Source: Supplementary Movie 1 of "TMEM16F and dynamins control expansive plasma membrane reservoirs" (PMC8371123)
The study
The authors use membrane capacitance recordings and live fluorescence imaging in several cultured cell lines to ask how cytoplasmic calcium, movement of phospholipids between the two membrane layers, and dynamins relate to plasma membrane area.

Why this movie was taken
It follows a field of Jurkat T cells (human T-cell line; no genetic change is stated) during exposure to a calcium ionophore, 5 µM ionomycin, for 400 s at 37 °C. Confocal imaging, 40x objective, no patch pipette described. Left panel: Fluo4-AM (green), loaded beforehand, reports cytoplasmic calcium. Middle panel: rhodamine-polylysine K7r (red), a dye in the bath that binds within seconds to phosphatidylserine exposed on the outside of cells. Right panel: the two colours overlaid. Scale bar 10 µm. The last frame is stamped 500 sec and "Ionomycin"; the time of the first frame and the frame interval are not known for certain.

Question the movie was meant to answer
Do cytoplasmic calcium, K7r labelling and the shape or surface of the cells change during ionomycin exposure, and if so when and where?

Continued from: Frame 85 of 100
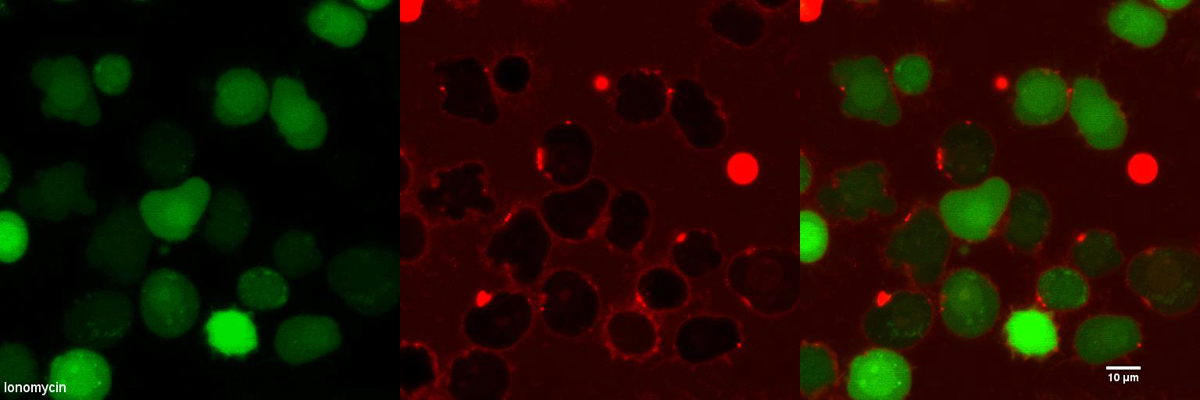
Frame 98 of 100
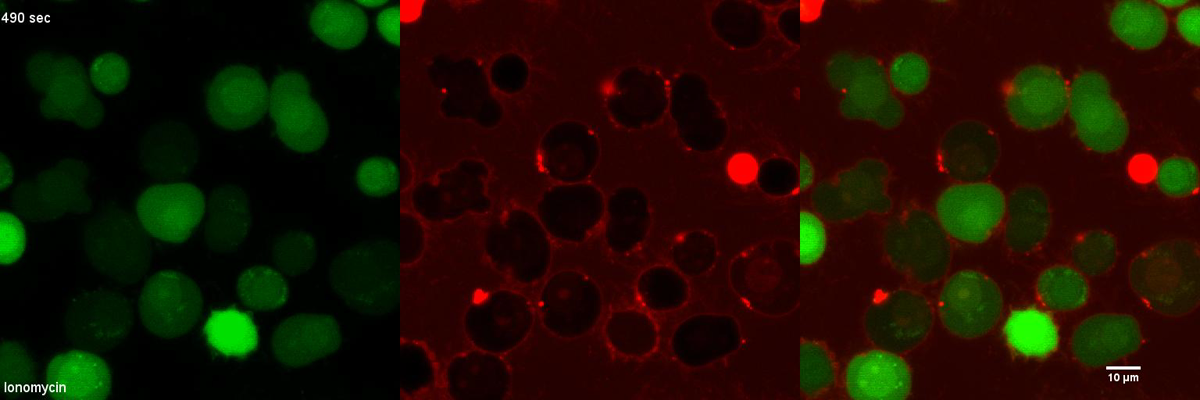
The Jurkat cells are now rounding and filling out as PS-exposing cells that retain Fluo4. The left of the two adjacent Fluo4-bright cells still has a notch at about 445 s. It fills in by 455 s, leaving a broad rim of cytoplasm around a Fluo4-bright core, probably the nucleus. Its profile is roughly 15% wider than at 425 s. The central cell takes up its remaining bulge more slowly, becoming oval by 490 s, and an angular dim neighbour also rounds. By now about ten cells have profiles 40–85% larger in area than at 130 s, and the brighter ones have lost a third to a half of their peak Fluo4 intensity, as expected if the dye were diluted into larger cells, though bleaching, leak or falling calcium could contribute. Loss of cortical tension or osmotic swelling, drawing on membrane from folds or added by exocytosis, could explain the growth; one optical slice cannot show that total surface area grew.

K7r rims persist, smoother on several cells, with no new wave of labelling. A dim cell near the upper left, which has a full K7r rim, and the right of the adjacent pair keep rounded lobes, so recovery is incomplete.

Faint internal K7r strengthens in several dim cells and takes a nucleus-like shape in some; slow entry or out-of-focus surface label could explain it.

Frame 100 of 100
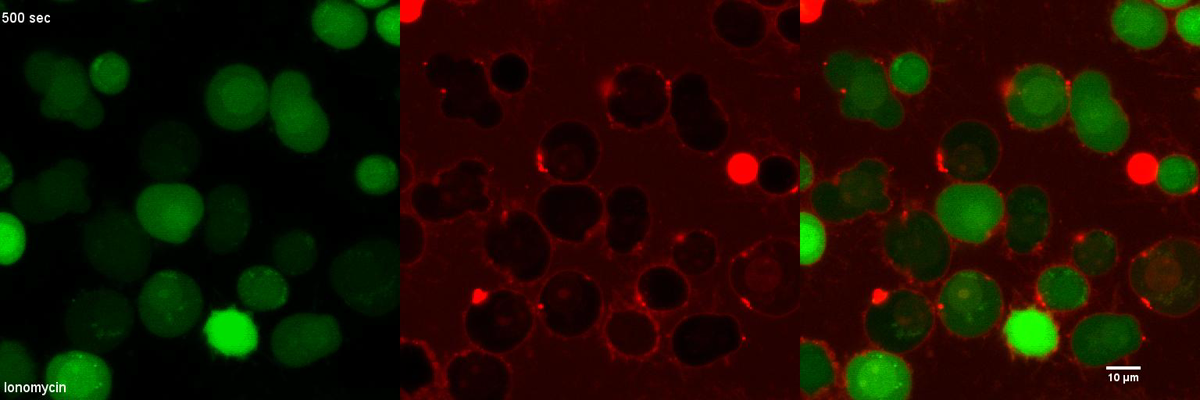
The Jurkat cells end the movie in a steady state, about 425 s after the ionomycin label appeared: Fluo4 barely changes, K7r rims persist, and no cell newly scrambles, blebs or lyses between 490 and 500 s. The central cell stays oval and the lobed cells keep their lobes, so the slow rounding has no visible further step here.

The faint internal K7r is informative. In the large dim cell at the field edge, it fills a round, nucleus-like region and now exceeds the bath, and in several others a small bright spot, perhaps a nucleolus, stands out inside. That pattern makes out-of-focus surface label less likely there, and Fluo4 bleed-through cannot explain it in so dim a cell. Slow dye entry and binding to nuclear RNA or DNA is more probable, so these membranes may be slightly leaky without the rapid rupture seen earlier. The small cell that came into view late has no such signal.

Overall, Fluo4 rises first, PS exposure follows cell by cell, and surface remodelling overlaps it. The sequence fits calcium-activated TMEM16F, but the movie tests neither TMEM16F nor dynamins, and an optical slice cannot show membrane area growing. In patched Jurkat cells, ionomycin doubled membrane capacitance, and cells lacking TMEM16F neither exposed PS nor expanded (PMC6345885).

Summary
Resting Jurkat cells keep phosphatidylserine (PS) on the inner leaflet, and a sustained calcium rise can open scramblases such as TMEM16F, which move it outward. Before ionomycin, nearly all cells had unlabelled rims and excluded K7r. The ionomycin label appeared at about 75 s, and Fluo4 roughly doubled or tripled in most cells by 90 s. PS exposure lagged: one cell gained a beaded K7r rim at 135–145 s, at least five more between 160 and 185 s, and the last conspicuous holdouts from 290–320 s. Most cells retained Fluo4, so their membranes remained largely intact. One small cell that was PS-positive from the start burst at 180–185 s, with a K7r-bright cloud beside it, lost its Fluo4 and filled with K7r by about 230 s. One dim cell blebbed from about 110 s, before its rim labelled; others followed, most clearly from 235 s. Between about 330 and 490 s many blebs merged back or collapsed. From roughly 210 s profiles broadened steadily, by 40–85% in area in about ten cells, while Fluo4 in the brighter ones fell by a third to a half from its peak. Swelling, loss of cortical tension or added membrane could each contribute.

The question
Yes, all three change, but the movie answers only partly. Timing of calcium and PS exposure is clear: Fluo4 is raised by frame 31, when only one previously unlabelled large cell has a nearly complete K7r rim; many have rims by frame 42 and nearly all by frame 72. K7r stays mainly at cell edges, often beaded. Shape change is also clear: the central cell carries a finger in frame 72 and is smooth and oval in frame 100. Most profiles are much broader in frame 100 than in frame 26. A focus shift at about 305 s adds to this but cannot explain a rise that continues for minutes; still, one optical slice cannot separate membrane growth from swelling or unfolding. In patched Jurkat cells, capacitance doubled under ionomycin and this needed TMEM16F (PMC6345885). Without an untreated control or perturbation, this movie tests neither TMEM16F nor dynamins.

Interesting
First, Fluo4 brightness did not predict scrambling: a dim cell labelled first, while a very bright spiky cell waited until about 295 s and was still spiky at 500 s. The first three cells to label were among the four whose Fluo4 had drifted up most before the drug, so calcium history may matter, as may TMEM16F abundance or threshold. I am confident of the mismatch, less of its cause, since dye loading varies. Ratiometric calcium imaging with tagged endogenous TMEM16F would test it.

Second, blebs are partly reversible despite persistent PS exposure, and the first cell to bleb did so about 70 s before a weak rim appeared; its large lobe then collapsed within 15 s at 410–425 s, leaving it compact. Cortical failure and bulging may be separable from scrambling. Confidence is moderate; actin imaging with calpain or myosin inhibitors, plus TMEM16F knockout, would help.

Third, several cells show internal K7r that becomes nucleus-like from about 360 s, in some with a nucleolus-like spot, suggesting slow entry without gross lysis. Confidence is moderate; z-stacks and impermeant nucleic-acid dyes of different sizes could distinguish entry from out-of-focus label.

